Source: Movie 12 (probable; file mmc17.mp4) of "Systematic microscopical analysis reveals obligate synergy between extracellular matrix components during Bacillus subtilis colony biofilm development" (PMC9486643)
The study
The authors use time-lapse confocal microscopy to follow colony biofilms of B. subtilis NCIB 3610 on MSgg agar at 30 °C, and compare the parental strain with mutants lacking extracellular matrix genes.

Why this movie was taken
It belongs to the set filming the periphery of the colony, where cells grow as long connected chains. The label gives the strain: tapA tasA, a double deletion lacking TasA, the matrix fibre protein, and TapA, which may anchor it to the cell and can template fibre formation. Grey signal is GFP, made constitutively by about 20% of the founding cells; the other 80% are the same mutant without GFP, for contrast. Single panel; the colony centre lies beyond the left side, so left to right is radially outward. One frame every 10 min; the printed clock is approximate time since cells were spotted on the agar, 10h:30m to 22h:40m. Scale bar 100 µm; field about 890 µm wide.

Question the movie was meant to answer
How does the biomass at the edge of a colony lacking TapA and TasA behave over time, and how are its cell chains arranged and moving?

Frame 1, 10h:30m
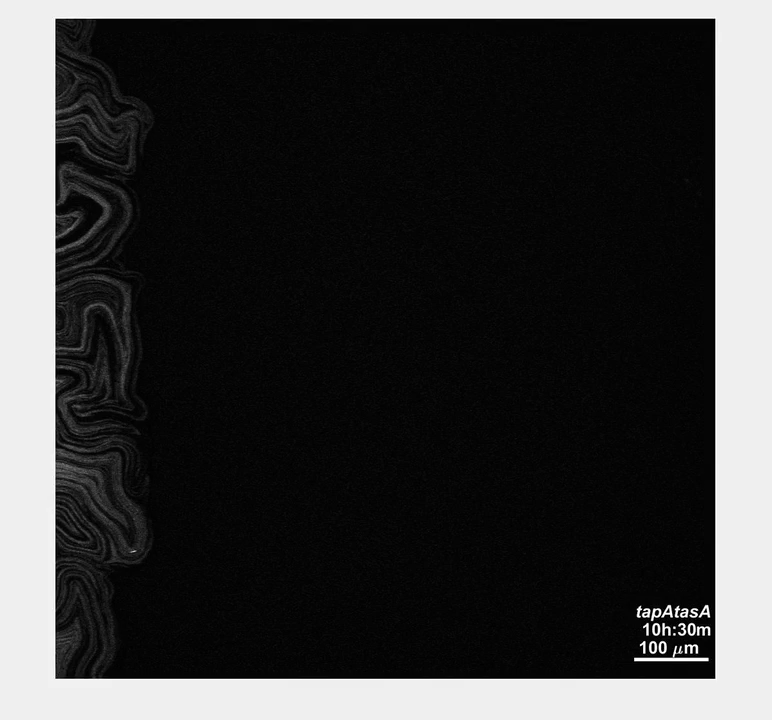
The colony edge here is built of *B. subtilis* cells that stay joined end to end after division. In other work, sessile cells in this state keep motility and the septum-splitting autolysins low, so each lineage lengthens as a chain. Because every cell along it grows, a chain confined by its neighbours and by friction with the agar is compressed along its length, buckles and folds into loops, and these loops push the edge outward. Normally the cells also secrete exopolysaccharide, TasA fibres and the hydrophobin BslA. This mutant lacks TasA and TapA but should still make the other two, so the movie asks how chains arrange and move without the protein fibres.

At 10.5 h the edge is already a mat of bundled, folded chains reaching about 125 µm into the field, with bare agar beyond. GFP-positive strands run side by side through hairpins and nested loops, and the dark lanes between them are probably unlabelled siblings, so chaining and buckling do not require TasA or TapA. At the front the chains mostly curve round parallel to the edge, closing off rounded lobes separated by clefts, as expected if folded loops rather than free chain tips lead expansion. A single frame cannot show their motion.

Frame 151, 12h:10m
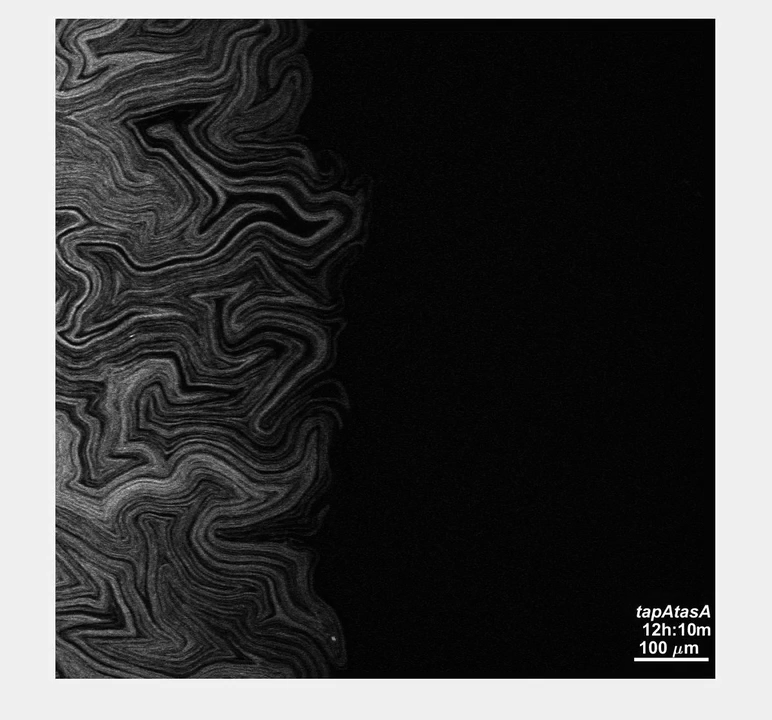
The chains keep growing and carry the edge outward by roughly 280 µm at its leading lobes in 100 min, about 3 µm/min, with no stall. The front moves too fast for growth at the rim alone. The lobe with the dark core, probably non-GFP siblings, stretches radially as its tip advances while its inner folds lag, so elongation is probably spread through a band behind the front, each segment adding to the push.

The earlier inference of loop-led expansion now has motion behind it: strands that curved along the edge kink, bend into hooks and sharpen into hairpins. A bright spot in one lobe stays near its tip while drifting sideways, so the front biomass is carried along rather than overtaken. Neighbouring strands stay together, as expected of mechanically pushed chains rather than swimming cells. Surfactant or osmotic spreading could assist. The interior brightens, probably through thickening, though overall brightness flickers between frames.

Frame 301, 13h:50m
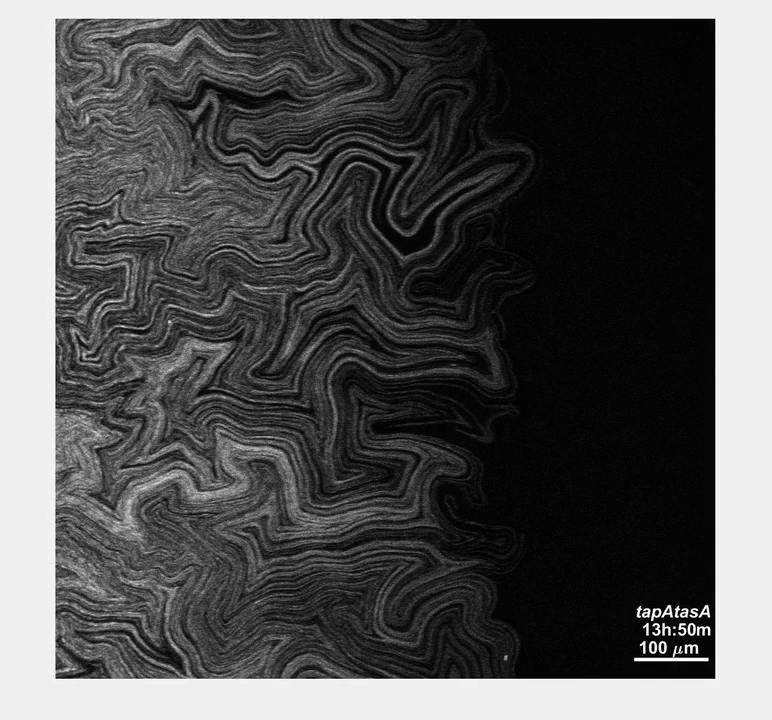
The chains are still elongating throughout a broad band, and the whole sheet stretches outward. The leading lobes gain about 225 µm in 100 min, slightly slower than before but with no pause. The bright spot near the rim rides along by a similar distance, while another bright spot about 270 µm nearer the colony centre moves only about 50 µm. Biomass between them has therefore expanded radially, which supports the idea that growth behind the front pushes the rim. Strands near the front lengthen about 2.4-fold and those deepest in the field about 1.6-fold, as expected if growth slows gradually inward rather than being confined to the rim.

Elongating chains also keep buckling. The dark-core lobe deepens from a shallow bend into a sharp V, and smoother bundles further back take on finer zigzags, probably because crowding there blocks outward escape. A cleft once open to the agar is drawn into a narrow lane between flanking bundles. Strands bend together without visibly breaking, so coordinated folding persists without TasA or TapA, perhaps aided by exopolysaccharide. GFP flickers everywhere between frames, but strands behind the front brighten by up to about half while the rim dims. With length also growing faster than area, the mat there is probably packing tighter or thickening.

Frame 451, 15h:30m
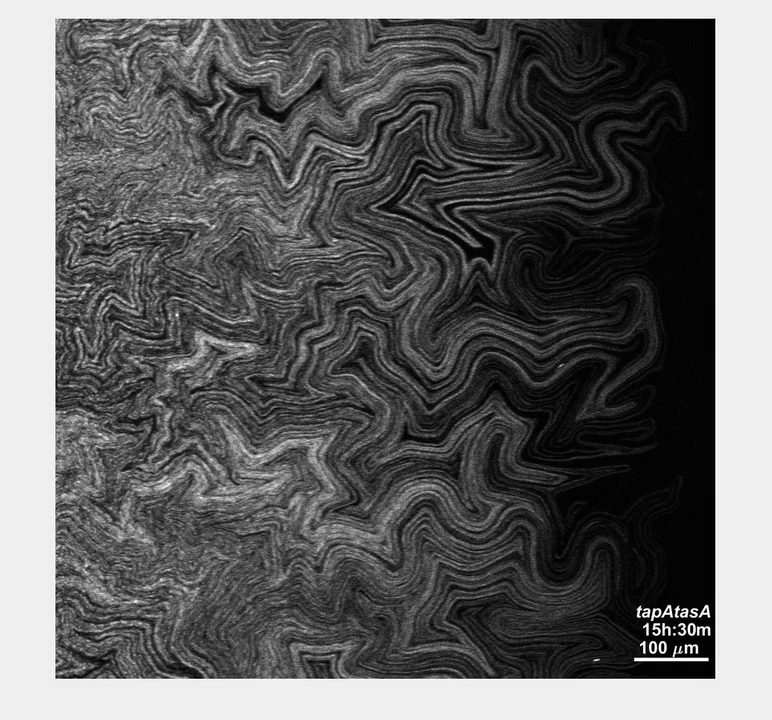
The colony keeps expanding as its chains lengthen, but outward transport now falls off steeply with depth. The leading lobes gain roughly 200 µm in 100 min, still slowing slightly. A bright spot less than 100 µm behind the rim travels about 145 µm, while one roughly 450 µm further in moves only about 10 µm. The stretching band therefore lies behind the front, with a nearly stationary interior.

Chains whose ends and sides are constrained take up their new length by folding. Gently curved bundles develop regular arches, then sharper kinks. The long lobe at the front bends into an S with a hooked tip despite bare agar ahead, so drag on the agar probably suffices to buckle it. Folding also squeezes an open cleft into a small dark pocket, leaving non-GFP siblings or a gap.

In the deep interior, labelled and unlabelled lanes blur into a fine felt, perhaps from tighter folding or overlapping layers. Closer to the edge, lanes stay coherent without TasA or TapA.

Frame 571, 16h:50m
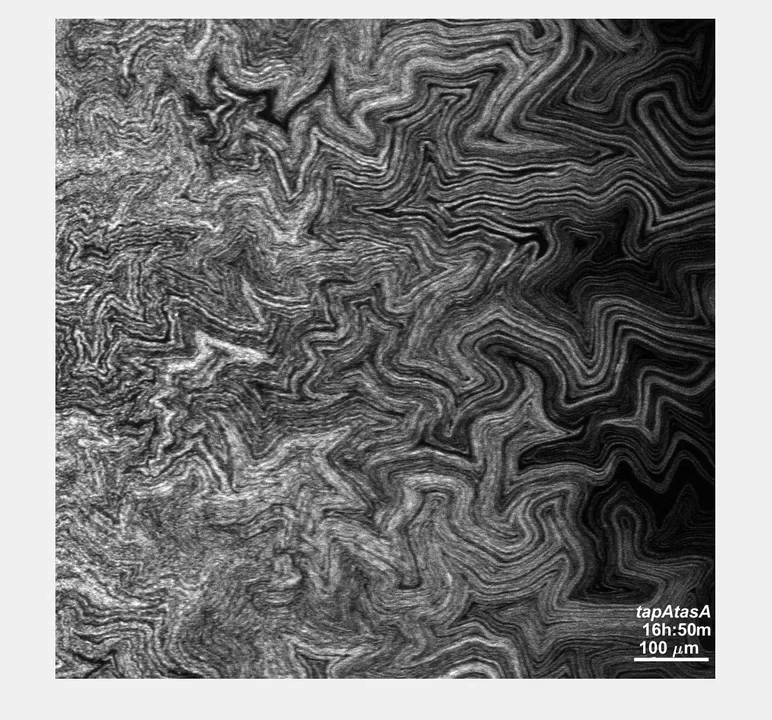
The growing chains carry the colony edge out of the field. Its leading lobes advance at roughly 2 µm/min until they leave, about 40 min into the interval, so later front speed cannot be read. The bright spot behind the rim moves only about 75 µm in 80 min, slower than before, as expected if material loses speed as it drops back into the crowded mat. Much of the interior hardly shifts, so the gradient persists.

In the moving band, the dark-core V is drawn into nearly parallel radial strands while the pocket beside it flattens to a slit. Probably outward flow aligns the bundles and crowding closes the gap. Those strands then gain fine ripples, and neighbouring arches sharpen into zigzags, so growth outpaces stretching. Small tight curls also appear at the margin of the deep felt, suggesting that chains there still lengthen but fold locally, perhaps partly out of the imaged plane. Large folds stay coherent without TasA or TapA.

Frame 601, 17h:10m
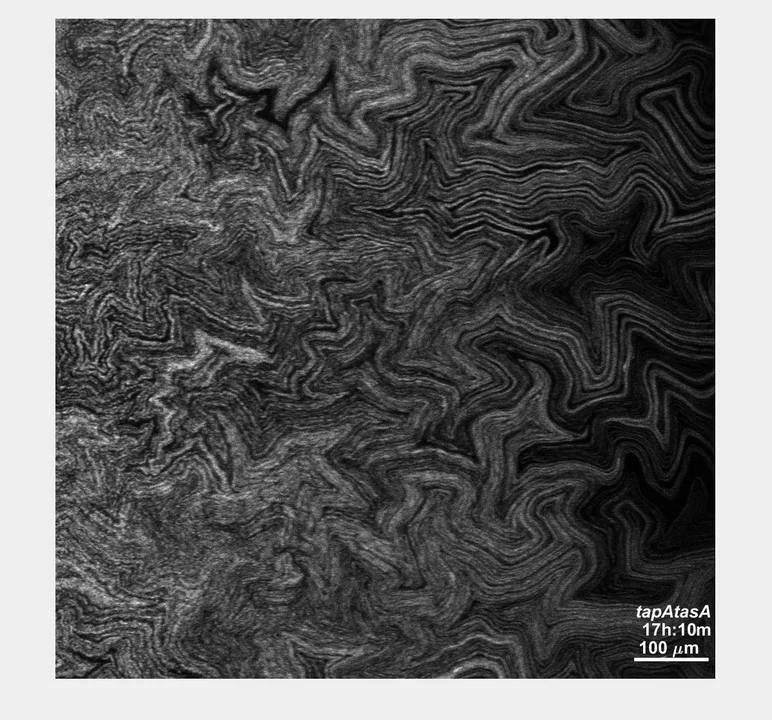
The outer chains are still lengthening, but they now spend more of that growth on tightening existing folds than on moving outward. In 20 min the slit-like pocket at the end of the radial strands shifts only about 15 µm away from the colony centre, roughly 0.7 µm/min, while the jagged dark clefts and bright folds of the deep interior stay essentially in place. The inward loss of speed therefore persists, although the front itself is out of view.

Near the outer side, a broad V-shaped bundle narrows as its limbs steepen, and a rounded hairpin further out becomes more angular. Neighbouring strands bend together, as expected when elongating chains are hemmed in by equally growing neighbours. The still interior need not have stopped growing: its chains could be adding length too slowly to see here, or pushing it into upper layers.

GFP dims almost everywhere together, so an imaging or focus change is likelier than cell loss or reduced expression.

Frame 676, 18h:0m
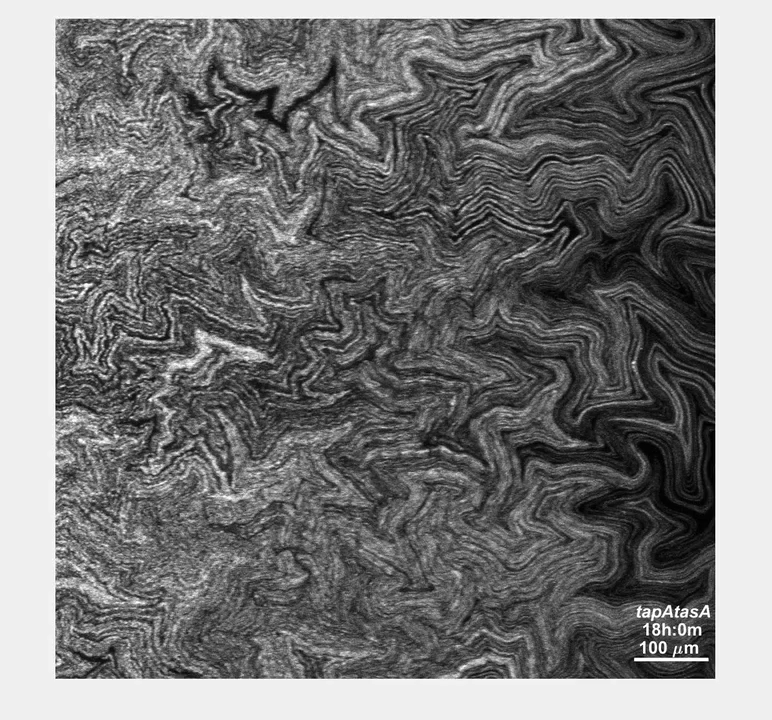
The chains in the outer band still lengthen, but more of the new length now goes into sideways folding and less into outward travel. The slit-like pocket moves about 25 µm outward in 50 min, roughly 0.5 µm/min. A bright spot on the V-shaped bundle, although farther out, moves only about 15 µm, so local folding also shapes transport and distance from the rim is not the only factor.

Beside that bundle, a shallow zigzag grows into a deep, narrow hairpin whose tip travels about 50 µm, largely parallel to the edge, into a dark lane probably filled by non-GFP siblings. Buckled chains are probably taking the easiest path as resistance ahead rises. The neighbouring lobe sharpens to a point, and the ripples on the radial strands become a regular zigzag shared by adjacent strands, so folding stays collective without TasA or TapA.

The deep clefts barely move. GFP recovers between alternately dim and bright frames, supporting an imaging cause for the earlier dimming.

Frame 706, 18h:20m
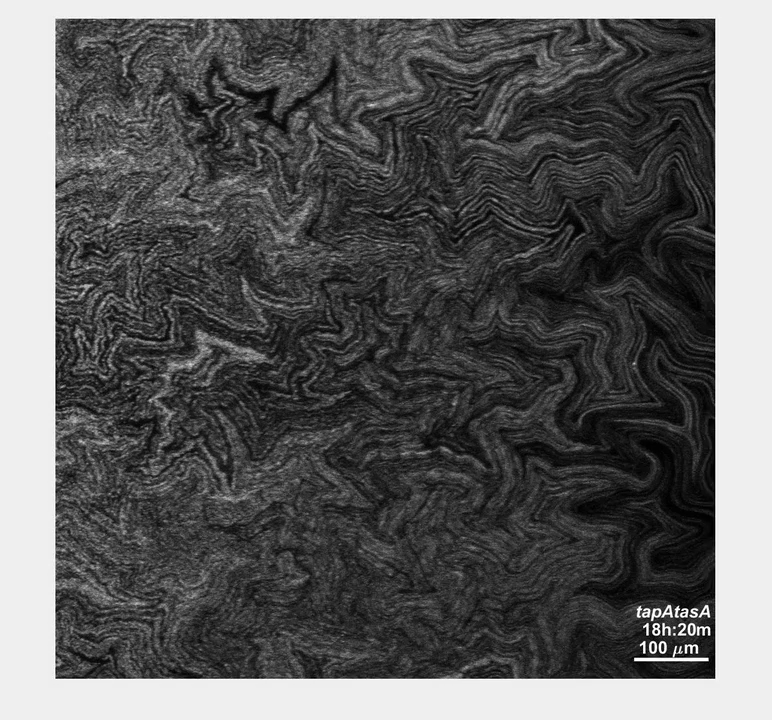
The chain mat is nearly still across its inner two thirds, but the chains nearest the rim keep growing outward with only a gradual loss of speed. The outermost band shifts roughly 10 µm outward in 20 min, about 0.4-0.5 µm/min, and its strands lengthen by about a tenth. The deep hairpin's limbs spread, and the nearby arches are remodelled along with their neighbours. The bright spot on the V-shaped bundle is essentially in place, and the pocket beyond the radial strands shifts by only a few micrometres. The inward loss of motion therefore persists, with the slow zone now reaching well into the formerly moving band.

Further in, the dark clefts and tight folds keep their shapes, and strands there neither slide, unfold nor lengthen detectably. Crowding and drag probably hold them in place, while growth may be slowing as nutrients run down locally or may be going into layers above the imaged plane. These frames cannot separate those explanations.

GFP falls in two steps by 18h:20m over the whole mat with strands in register, again pointing to imaging or focus, not lost cells.

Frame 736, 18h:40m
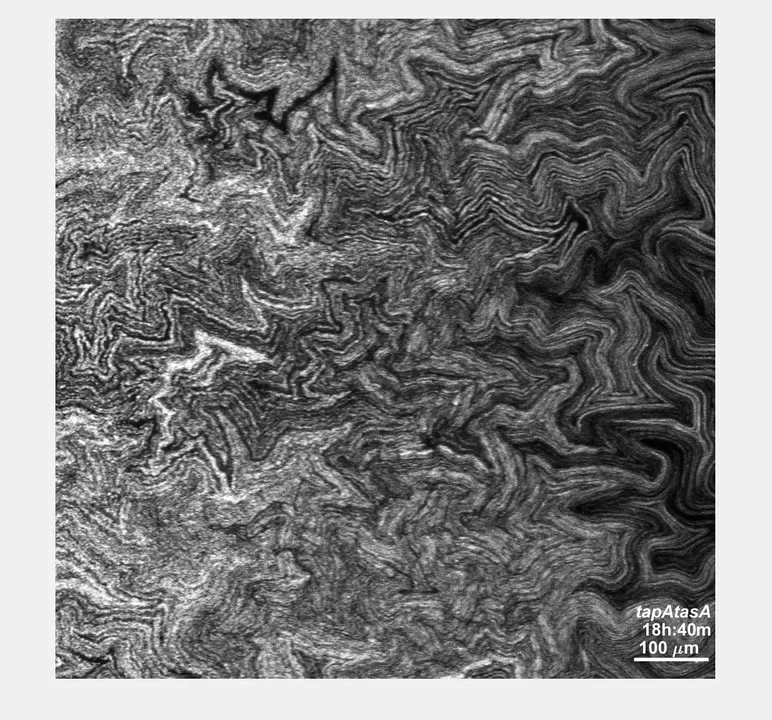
The chains are locked in place through the interior, and clear displacement is confined to the outer part of the mat. Near the rim a hooked fold and the tip of the nearby tall arch shift up to roughly 10 µm outward in 20 min, while the outermost band as a whole averages about 0.4 µm/min and neighbouring strands move together. Strands there lengthen by about a tenth in the same time, so continuing growth probably drives the creep and the sharpening of folds; a pull from chains advancing beyond the field could assist.

The pocket beyond the radial strands shifts only slightly. The dark clefts and interior zigzags hold their positions and angles, so chains there neither relax nor visibly buckle further. Folds formed by growth thus persist without TasA or TapA once movement fades. Crowding, agar drag and perhaps exopolysaccharide probably hold them, although unseen upper layers could still be growing.

GFP rises everywhere over the same fold pattern, which supports an imaging cause for the earlier dimming and gives no evidence of new biomass.

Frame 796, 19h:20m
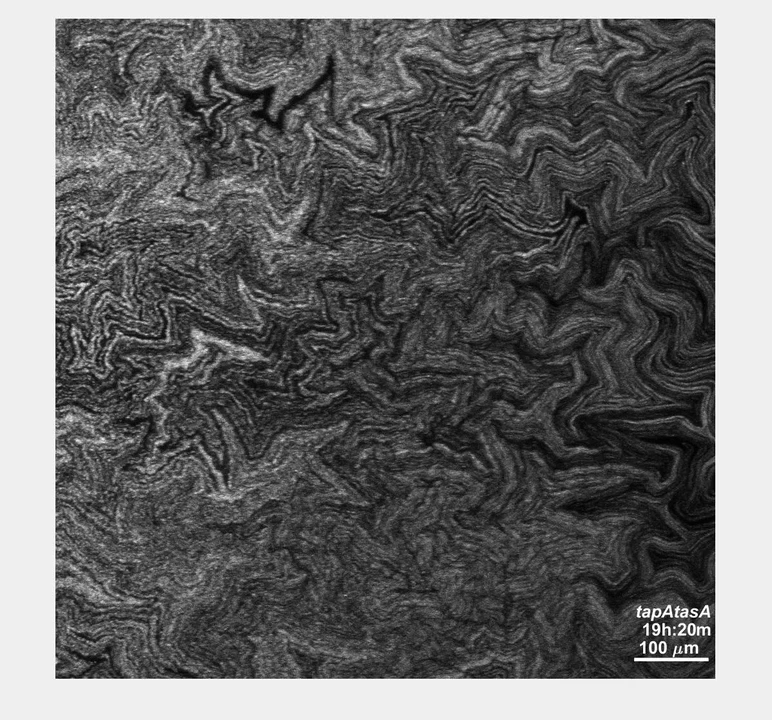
The outer chains keep lengthening and folding while the inner half of the mat stays jammed. Near the rim, material including the tip of the tall arch moves roughly 10 µm, outward and partly along the edge, in 40 min, about 0.3 µm/min and slower than in the last interval. Strands there lengthen by about a fifth in the same time, far more than that travel absorbs, so the rest goes into folding. The V-shaped bundle bends into a zigzag, rounded hairpins become angular, and the open dark spaces between bundles narrow as their neighbours bend with them. Chains with little room to escape therefore sharpen and press together rather than travel.

The deep clefts and the interior zigzags shift by only a few micrometres with no consistent outward direction, too little to call flow. Strands there neither lengthen measurably nor spring back, so without TasA and TapA the folds still persist. Friction and crowding could suffice, without requiring a stiff matrix.

GFP alternates between dim and bright over strands that can still be followed, so the final dimming and softer strand detail do not show cell death or chain breakdown.

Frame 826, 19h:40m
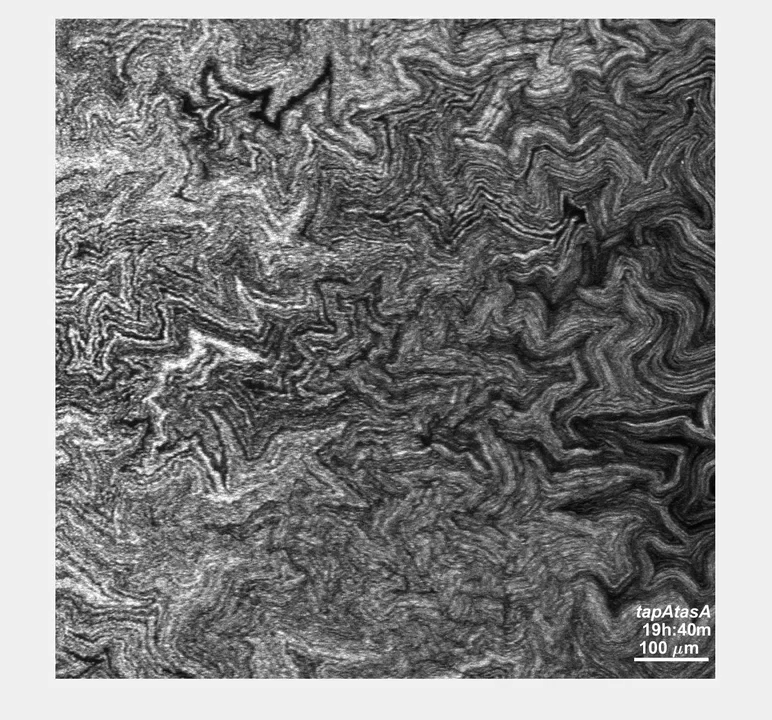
The outer chains creep ever more slowly but are still growing, while the inner half of the mat is static. Over 20 min the outermost folds shift by about 4-5 µm, roughly 0.2 µm/min, and their strands lengthen by about 8%, so the bundles near the rim continue to kink and press against one another. Travel is small for so much new length, which again means that growth is being stored in folds rather than carried outward. The dark clefts and the interior zigzags keep their positions and angles, as expected if crowding and agar drag balance whatever compression remains.

The stillness of the interior does not prove that its cells have stopped growing. Nutrient depletion could be slowing elongation, but chains could also be adding length into layers above the imaged plane.

GFP rises across the whole mat, mostly in the last 10 min, and sharpens the contrast between labelled and unlabelled lanes. Because the same strands are present, imaging or focus is a likelier cause than a burst of expression or new biomass.

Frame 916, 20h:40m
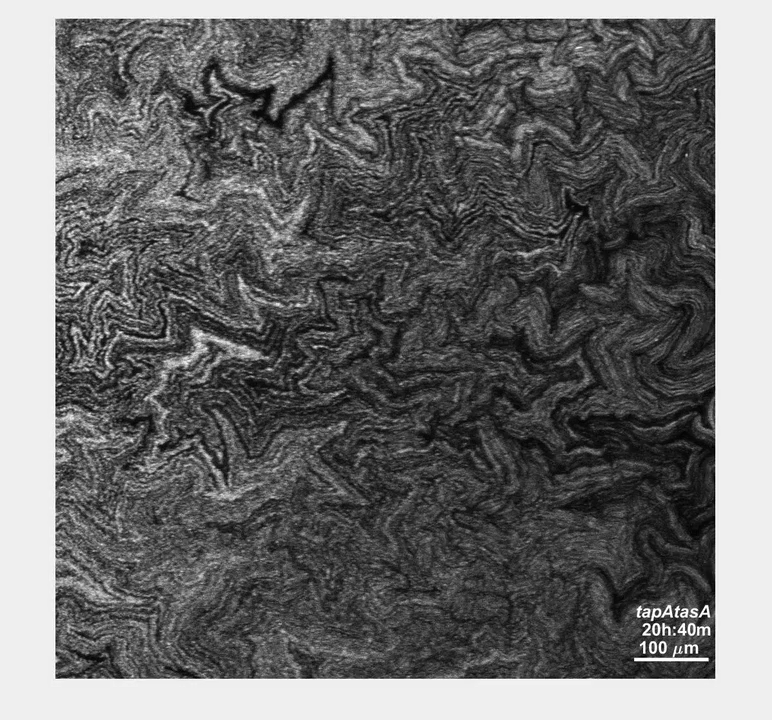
The outer chains are still reworking their folds, although the inner half of the mat remains jammed. Over the hour the strands nearest the rim lengthen by about 15%, and those a little further in by about 10%, yet they move only about 5-7 µm outward. New length is therefore stored almost entirely as folding: smooth arches become kinked, strand bundles take on finer ripples, and dark spaces between bundles close. The pocket beyond the radial strands narrows with little net travel. With too much resistance ahead to flow outward, the chains buckle at shorter wavelengths and press into the remaining space. A slight change in the imaged layer could add to the apparent closing of the pocket.

Nearer the colony centre, the dark clefts and zigzags keep their angles and positions, and strands there do not lengthen detectably. Crowding and drag therefore still seem sufficient to hold folds without TasA or TapA, though growth into upper layers remains unseen. GFP rises and falls repeatedly over this stable interior, so the final dimming is no evidence of cell loss.

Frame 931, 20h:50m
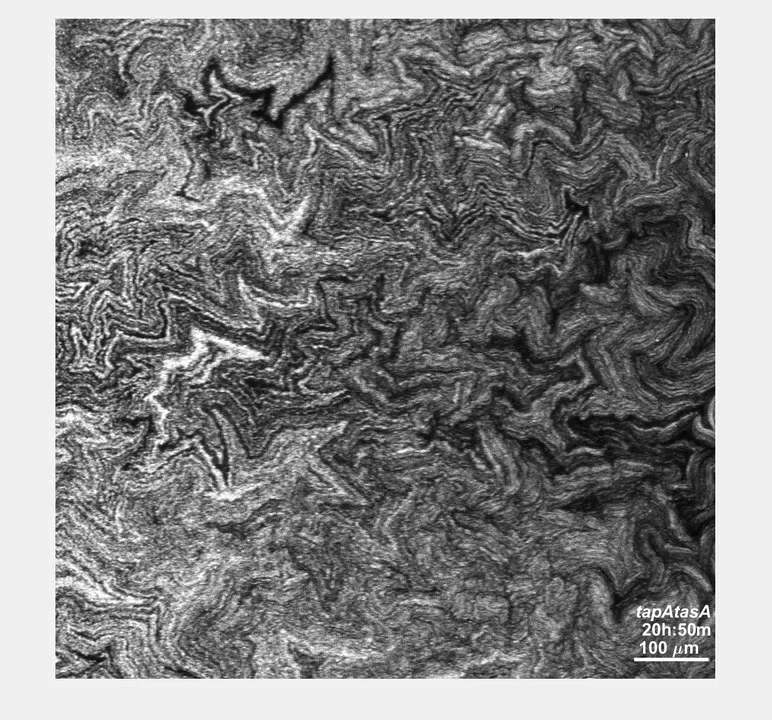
The chain mat holds still over these 10 min: no fold visibly travels, opens or tightens, either in the deep interior or among the outer chains. The narrow V-shaped dark lane and the jagged clefts nearer the colony centre keep their angles and positions, and the hooked folds near the rim move by about a micrometre at most. Any continuing elongation is therefore too slow to show in one interval, or is going into layers outside the imaged plane. Refolding near the rim had already slowed to a few per cent of added length in 20 min, so this short pause does not show that it has ended.

GFP rises across the mat, most noticeably in the already bright bundles of the interior, without new strands or rearrangement. A change that fast and widespread fits imaging or focus better than new cells or a jump in constitutive expression. Labelled and unlabelled lanes remain distinct, so the siblings still lie in coherent bundles without TasA or TapA.

